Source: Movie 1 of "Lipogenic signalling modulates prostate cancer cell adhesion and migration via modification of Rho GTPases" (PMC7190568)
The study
The authors use shRNA to deplete fatty acid synthase (FASN), the enzyme that makes the fatty acid palmitate, in human prostate cancer cell lines, and test what this does to cell behaviour, including migration, adhesion and proliferation.

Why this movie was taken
It is the control for a companion movie of FASN shRNA (A3) cells. It shows control 1542-CPTX cells, a line derived from a radical prostatectomy, on Matrigel. In the migration assay cells were serum starved, stimulated with HGF (10 ng/ml in the figure legend, 20 ng/ml in the methods) and imaged at 37 °C every 5 min for 16 h; the 192 frames fit this, but the movie's caption does not state its treatment or timing. Single panel, greyscale, apparently transmitted light; no fluorescent marker is mentioned for this assay. No clock or scale bar is visible in the first and last frames.

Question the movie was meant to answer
How do control cells behave over the recording (movement, shape, division, survival), as a baseline for comparison with FASN-depleted cells?

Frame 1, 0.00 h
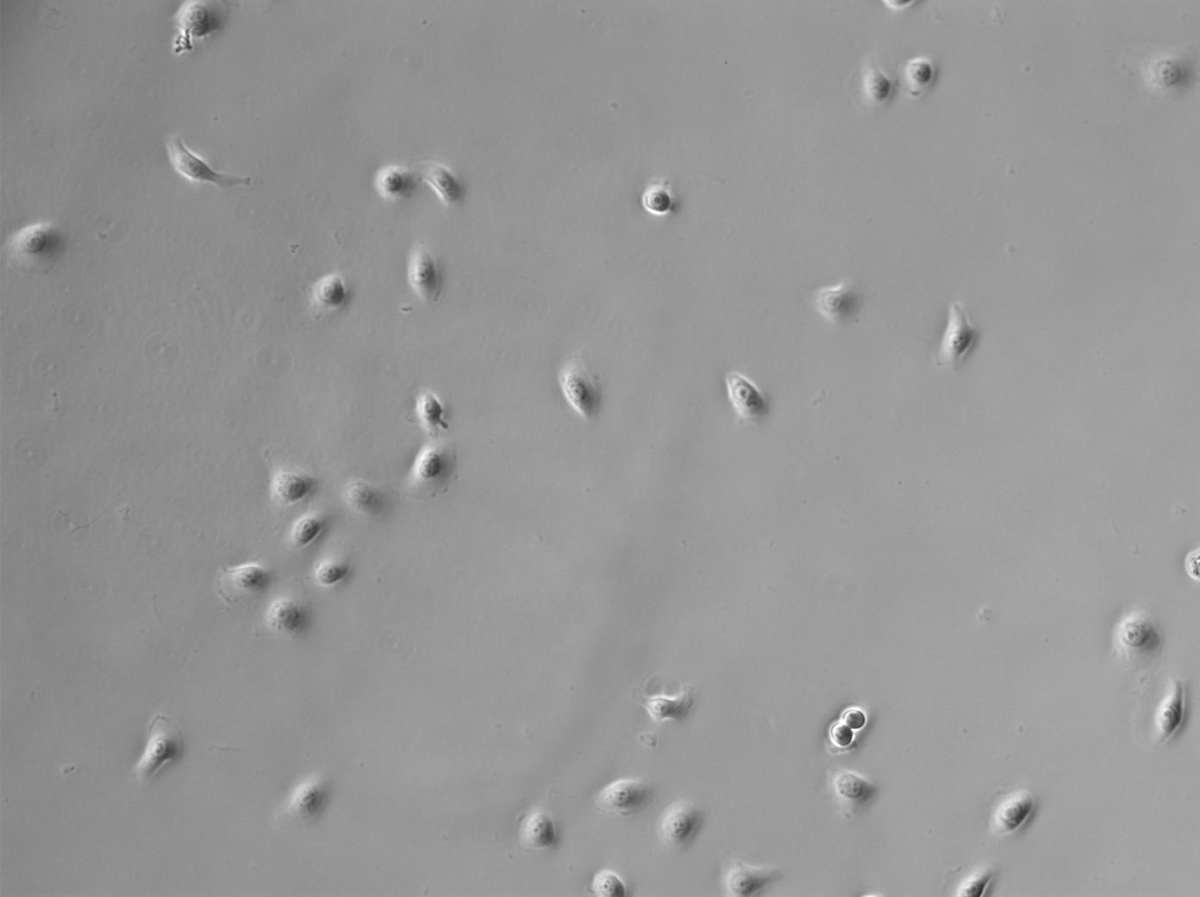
These are human prostate cancer cells crawling as individuals on Matrigel, a laminin- and collagen IV-rich basement membrane gel that they grip mainly through integrins. A migrating cell of this kind pushes out a lamellipodium by Rac- and Arp2/3-driven actin assembly, anchors it with new adhesions, then pulls up its rear by actomyosin contraction. HGF, if added here as in the described assay, would promote this through the MET receptor. FASN supplies palmitate for membrane lipids and for palmitoylation, which anchors many signalling proteins to membranes, so its loss could plausibly affect motility or growth. These control cells set the baseline.

At the start, about 40 cells sit sparsely, mostly single or in loose groups without a continuous epithelial sheet, leaving plenty of free matrix to move into. Most are attached but only modestly spread, with compact oval bodies. A few are already polarised: one draws out a long, thin process, and another has a thin, fan-like margin beside its body, probably a lamella. Several cells are rounded and highly refractile. The touching round pair could be daughters of a recent division, and the single ones could be mitotic, poorly attached or dying; one still frame cannot decide, nor can it show speed or direction.

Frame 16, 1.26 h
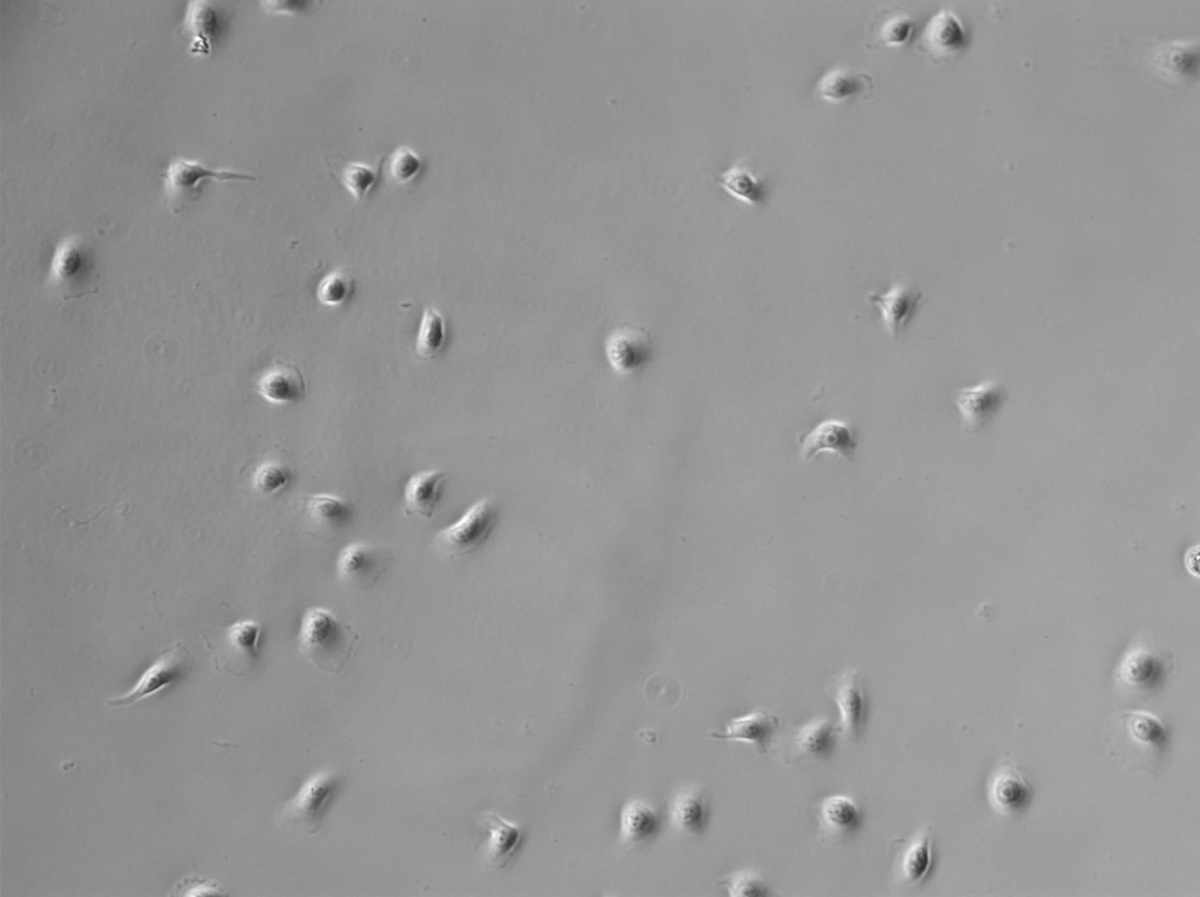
The cells are migrating individually and persistently enough to cover one to two body lengths in 75 minutes, with no shared direction, which argues against drift or a gradient guiding them. One cell in the loose left-hand group moves away behind a ruffled, fan-like margin, which fits actin assembly pushing the front while actomyosin retracts the rear. Many cells alternate between compact, pointed and crescent shapes, so adhesions are probably turning over rapidly. Two neighbouring cells touch, then slide apart without staying joined, suggesting weak cell–cell adhesion. Not all cells travel: the one with a long process keeps its body nearly in place as the process thins.

The round pair flattens within about 25 minutes into two separate, attached cells, supporting the idea that they were daughters re-forming adhesions after mitosis. The single round cell in open matrix also spreads and crawls off, so it was viable. Another at the edge stays round and immobile, its state unresolved. Whether HGF drives this motility cannot be judged without an unstimulated comparison.

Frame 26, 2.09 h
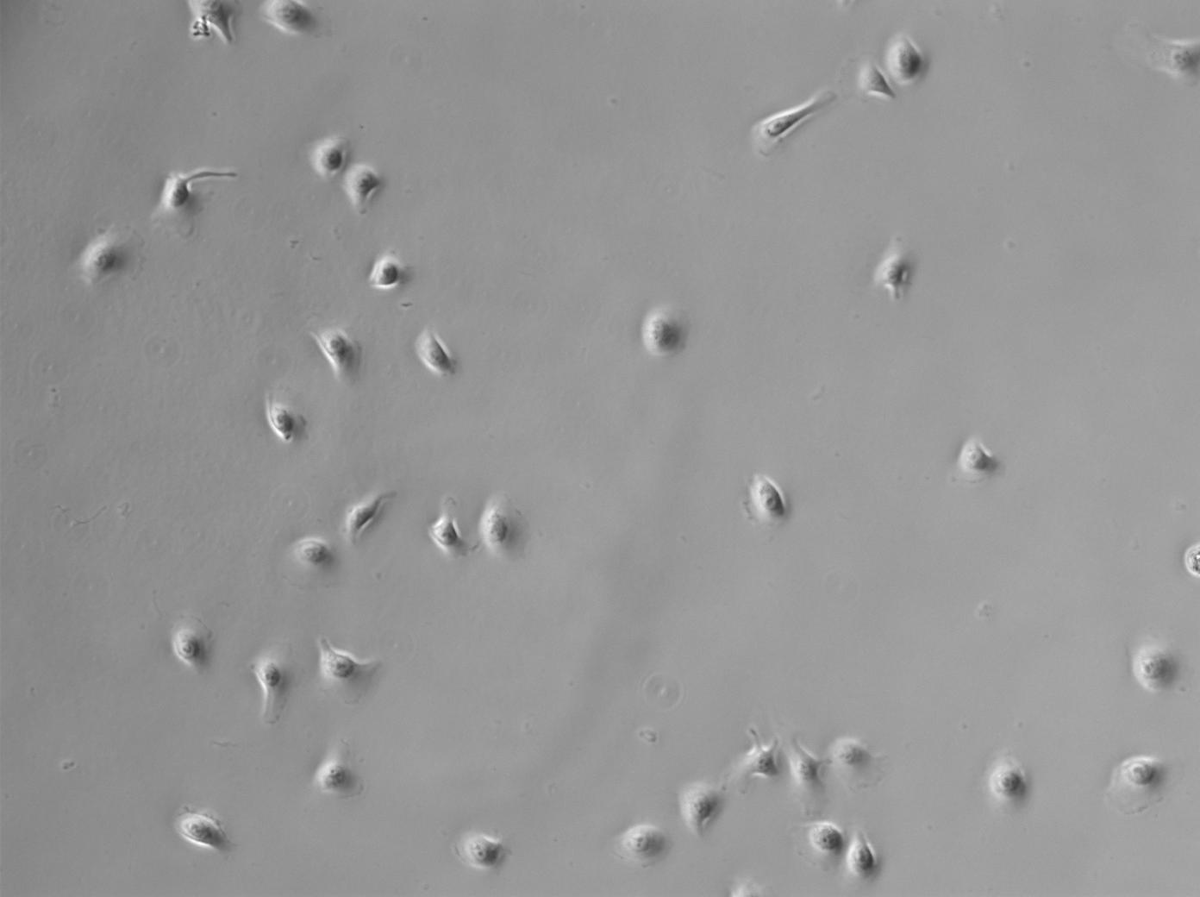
The cells continue to migrate individually, and one at lower left shows the full crawling cycle. It advances behind a broad lamella while stretching a long tail, then loses the tail between 1.51 and 1.68 h as its body becomes compact, and soon spreads a new thin margin ahead. Slow stretching followed by abrupt retraction probably reflects rear adhesions failing under actomyosin tension, perhaps aided by calpain cleavage or focal adhesion disassembly.

Encounters still produce no lasting cohesion. Four cells in the left-hand group briefly line up, then one elongates and turns away. At the top, one member of the pair leaves the field and a different cell takes its place. Contact may redirect some cells, but chance crossing could look the same.

Motility varies between cells: a crescent-shaped cell travels about two body lengths, while a broad round one glides slowly and the long-process cell shortens its process almost in place. No division or death is visible, and the round cell at the edge remains unresolved.

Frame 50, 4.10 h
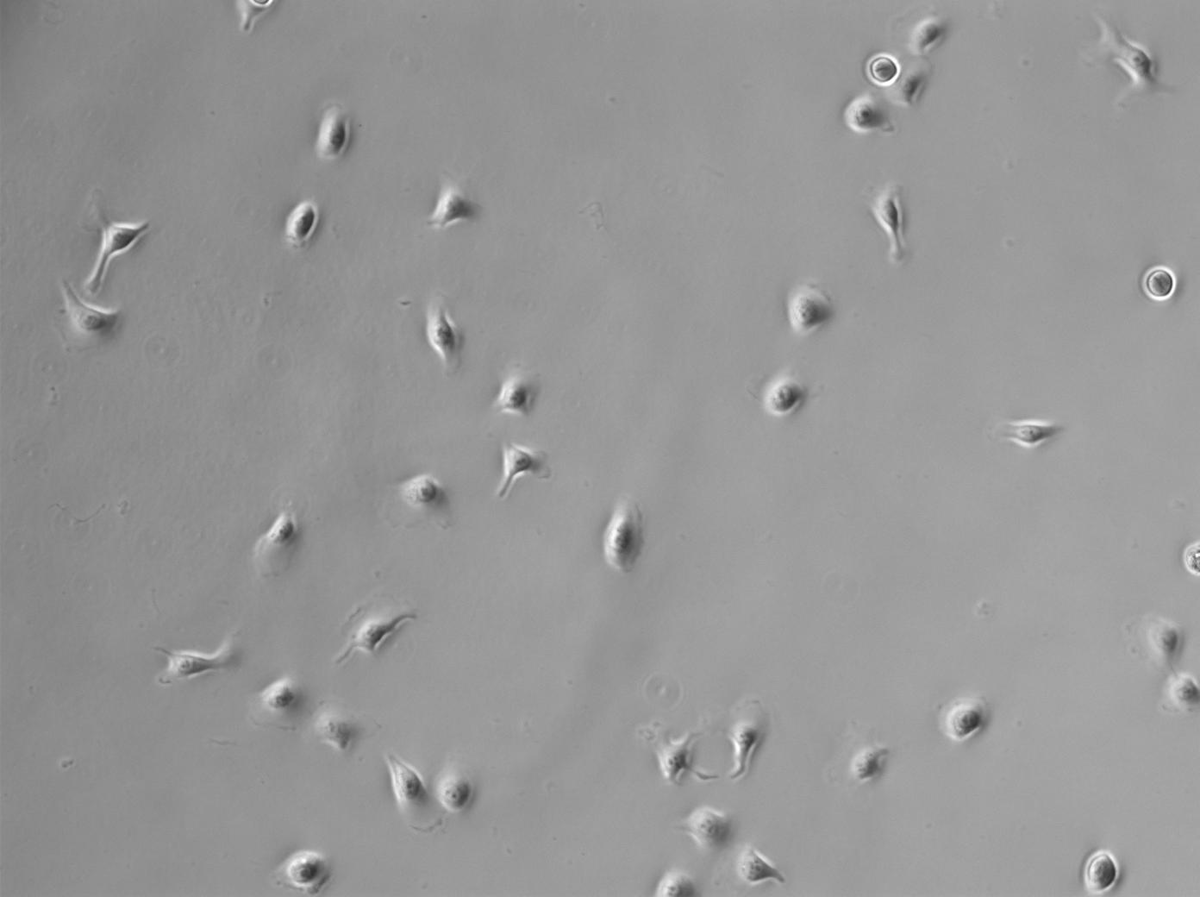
The population stays motile, but some cells now stop crawling and round up, and at least one divides. Near the right edge, a spread cell becomes a bright sphere by 2.76 h, is a doublet by 3.18 h, and has two spreading daughters by 3.60 h, so rounding, cytokinesis and re-adhesion together take about an hour. A sphere at the top edge probably splits at about 3.1 h too, though it is partly outside the field. Other attached cells turn into spheres: one in the upper-right cluster by 2.76 h, and another between 3.43 and 3.77 h after crawling in from the right edge. A lower-right cell, elongated at 3.77 h, is compact and bright by 4.10 h. Mitotic entry is likely for these, since cells then dismantle adhesions and raise cortical actomyosin tension, but detachment or early death is possible. The upper-right sphere has stayed round for at least 80 minutes without visibly dividing.

Elsewhere, the broad oval cell left of centre brushes a process-bearing neighbour, then glides about two body lengths away, and the lower group disperses. One far-left pair repeatedly touches through thin processes, so some contacts last longer. The long-process cell has now travelled. No cell clearly dies.

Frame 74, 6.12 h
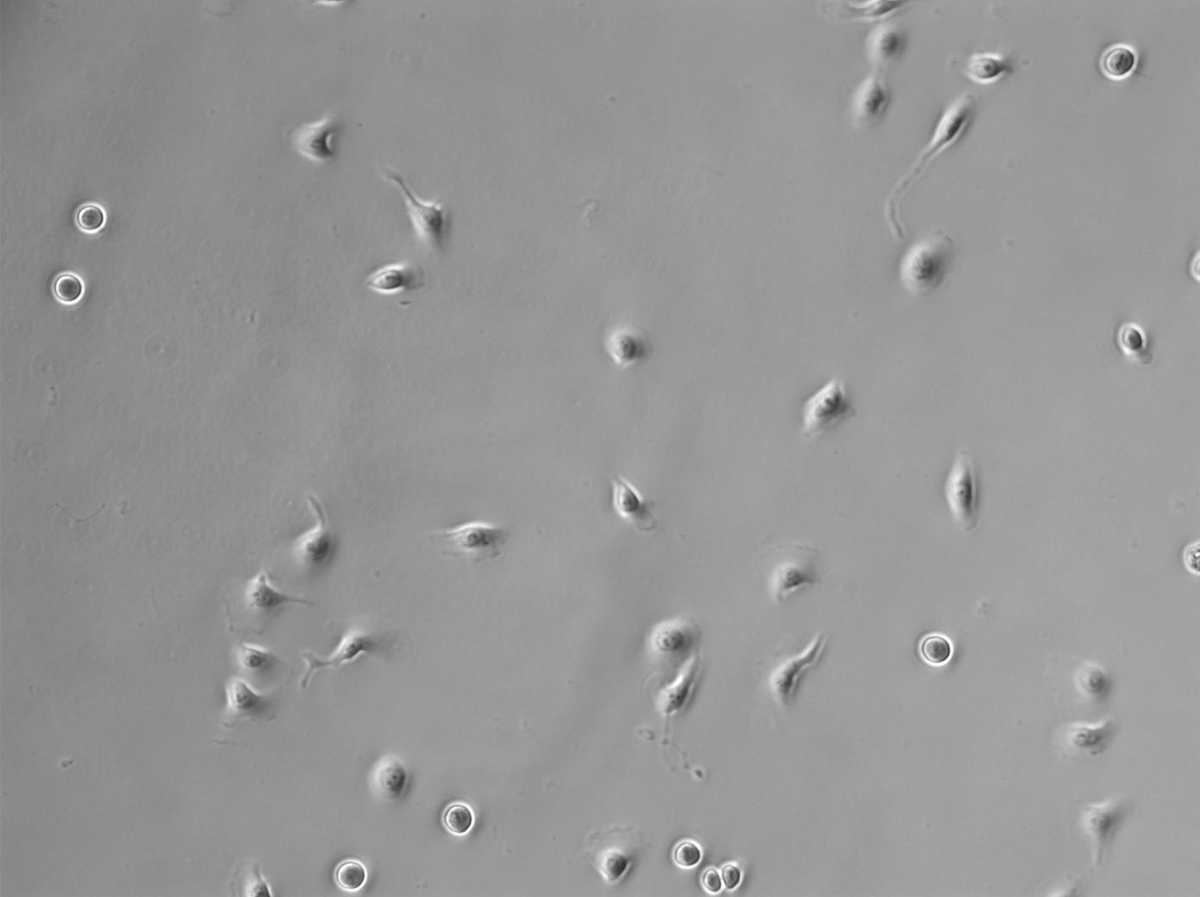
The control cells are now clearly proliferating as well as migrating. The three rounded cells left unresolved at 4.10 h were mitotic: the sphere in the upper-right cluster becomes a doublet by 4.44 h, the right-hand one by 4.77 h, and the lower-right one by 5.11 h. Their products spread and begin moving apart, consistent with cytokinesis followed by integrin re-adhesion.

A second wave of rounding follows. Both far-left cells that kept touching round up, one by 5.11 h and the other by 5.78 h; they started the recording well apart and met only at about 2.5 h, so their close timing may be chance. A lower-right cell rounds by 5.19 h. The well-spread upper-right cell collapses into a sphere between 5.78 and 6.12 h. Of two bottom cells rounded by 5.78 h, one is already a doublet. Rounding alone does not prove mitosis: a right-hand spindle cell compacts at 4.44 h, then elongates again without dividing.

Other cells keep crawling, some with long tails; one leaves beaded remnants, probably membrane from adherent retraction fibres. The granular edge cell remains inert, so is probably dead or non-adherent.

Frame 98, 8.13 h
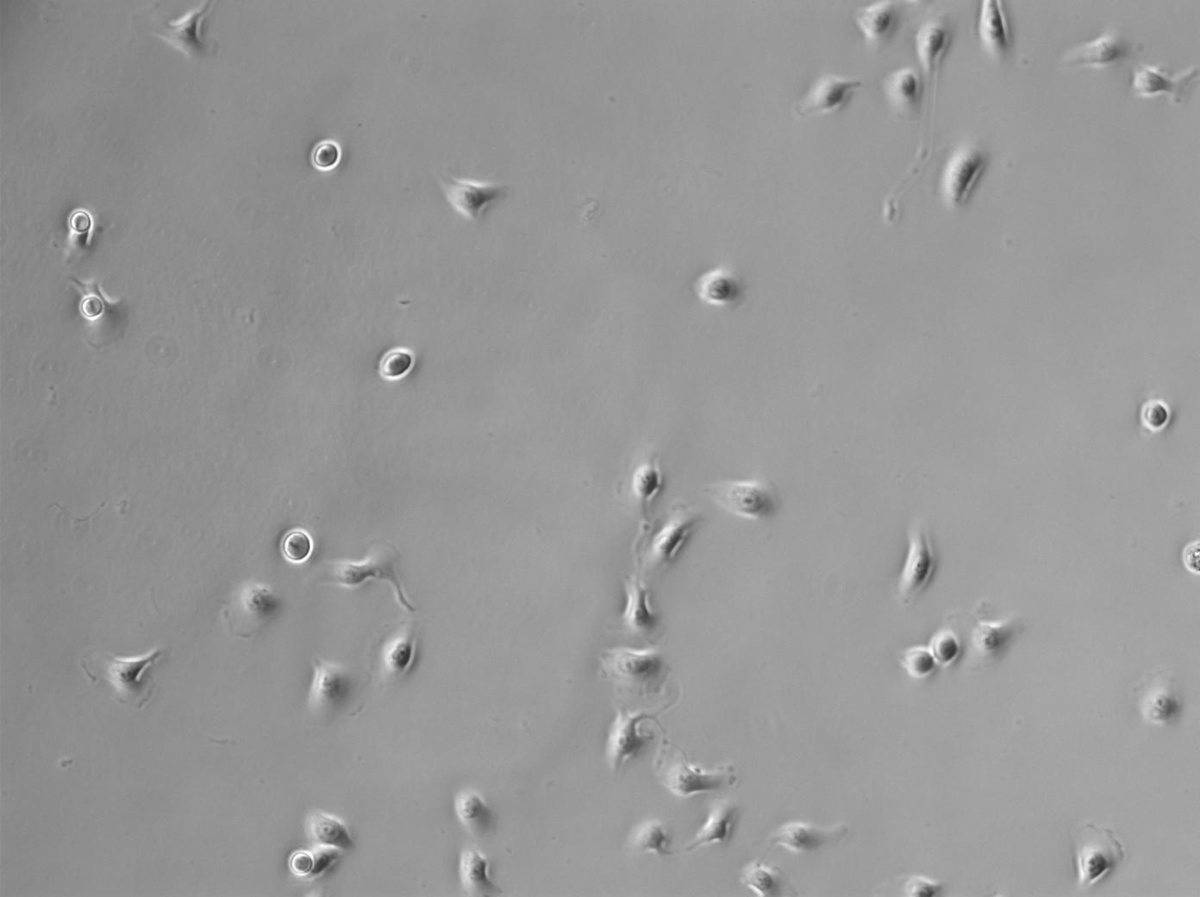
The proliferative wave now resolves: all seven cells still single spheres at 6.12 h have divided, so their rounding was mitotic. Mitosis varies widely in length. The lower far-left cell goes from sphere to doublet within about 35 minutes, and the upper-right cell divides by 6.79 h and has two attached daughters by 7.12 h. The upper far-left cell, round since about 5.1 h, splits only near 7.5 h, and the lower-right cell, round since 5.2 h, only near 7.8 h, more than 2.5 hours later, perhaps through slower spindle-checkpoint satisfaction.

Daughters also re-adhere unevenly. In both far-left pairs and the bottom-left pair, one spreads while its sister remains round beside or over it, probably because it has less contact with matrix. Three more cells have rounded: an upper-left one by 6.79 h, one in the left-hand group by 7.79 h and one left of centre by 8.13 h; their fate is open.

Migration continues without fixed direction. One cell leaves the left-hand group with three long arms, retracts them between 7.29 and 7.62 h and crawls on; another, right of the group, moves away and turns back toward it after about 7.1 h. At the top, a cell advances while its anchored tail thins to a strand. No death is evident.

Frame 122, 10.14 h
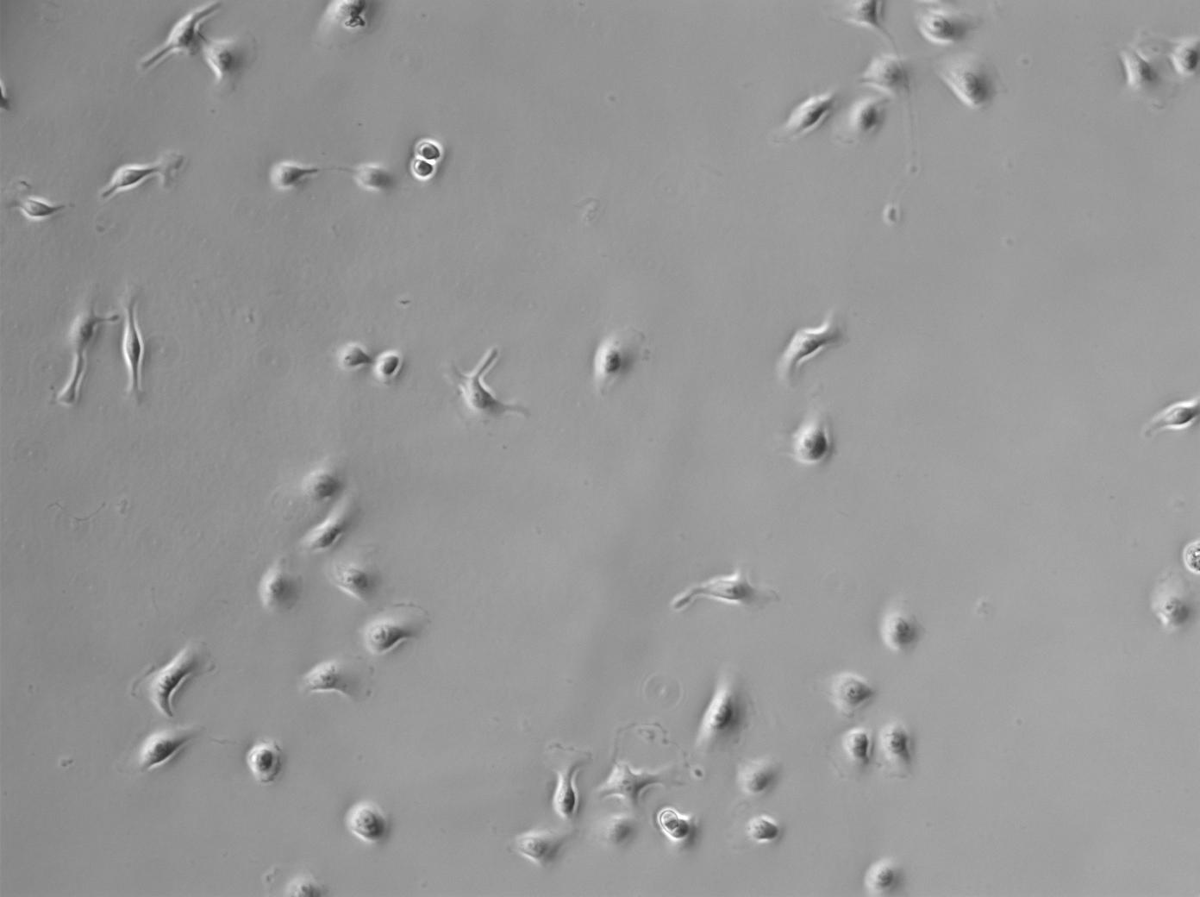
The population keeps dividing and dispersing, and the three cells whose rounding was open at 8.13 h were all mitotic. The upper-left and left-hand-group cells are doublets by 8.46 h, and the one left of centre by 9.13 h. The upper-left daughters crawl apart with thin processes still pointing at each other, either retraction fibres or a lingering intercellular bridge. The far-left sisters that lagged have spread and elongated by 9.80 h, so their delay was temporary.

Entry into mitosis continues: the crawling cell beside the upper-left pair is spread at 9.13 h, round by 9.47 h and a doublet by 10.14 h. A bottom cell rounds by 9.47 h and is probably dividing at 10.14 h. A right-edge cell rounds, elongates and rounds repeatedly without visible division, so rounding can also be reversible loss of spreading.

The central column breaks up. Two cells migrate away together, then separate; a third loses its tether to one of them after 8.46 h and slowly retracts it, supporting weak cohesion. No death is evident.

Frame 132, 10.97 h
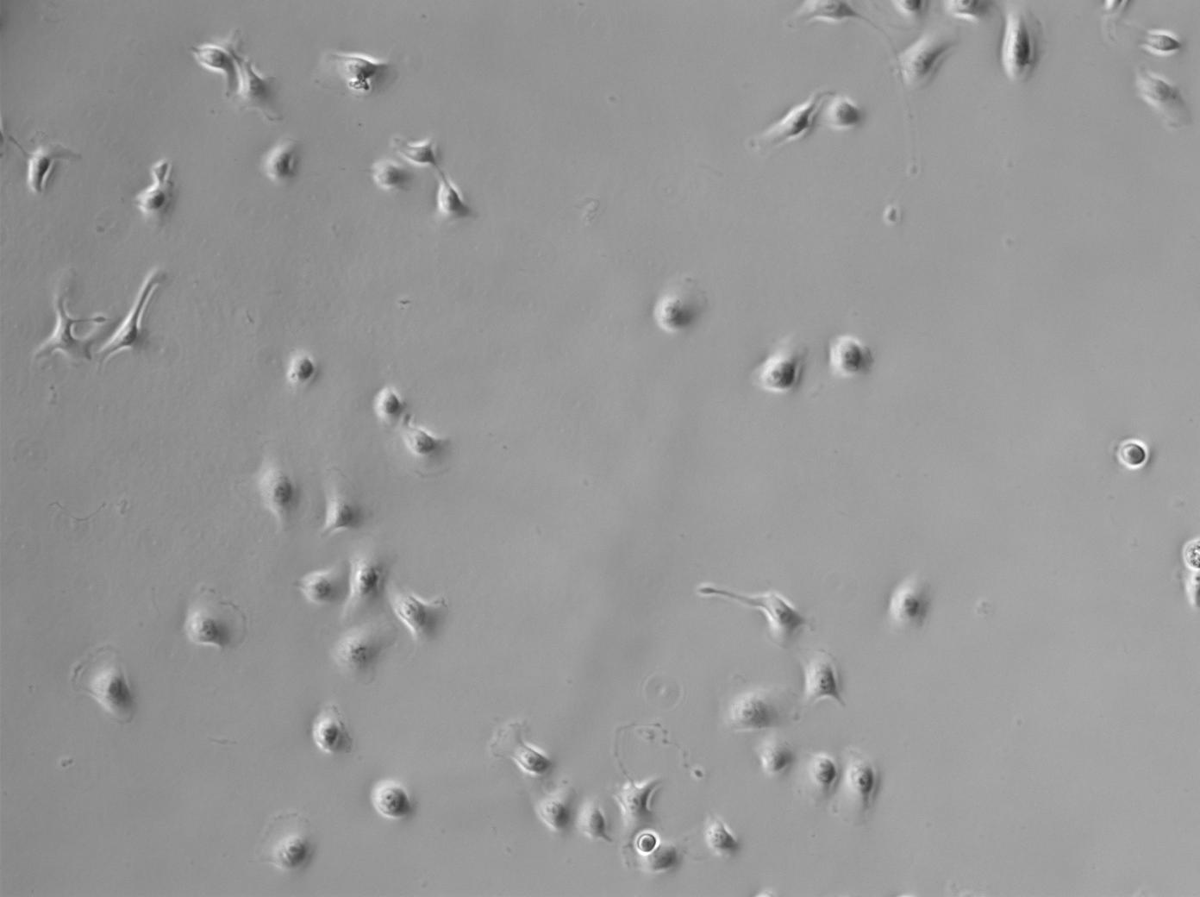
The latest mitoses are resolving into motile daughters. The upper-left doublet begins spreading by 10.39 h, and by 10.97 h it is two attached cells drawing apart on a thin connection, so re-adhesion takes under an hour. The older sister pair beside them has lost its facing processes, while the pair left of centre moves several body diameters apart. The bottom cell did divide: one product spreads while the other stays round against it.

At the right edge, the cell that had already rounded and elongated repeatedly does so again, turning from a long spindle at 10.72 h into a sphere by 10.97 h. Its record makes reversible loss of spreading likelier than mitotic entry, though mitosis is not excluded.

Migration remains plastic. At lower left, one cell's lamella shifts from its left side over the top to its right between 10.30 and 10.97 h, probably as actin assembly is redistributed around the margin. The star-shaped cell withdraws its arms, compacts, then travels with a new fan-like margin. Two cells right of centre touch by 10.30 h and separate by 10.97 h, again without lasting cohesion. No cell clearly dies.

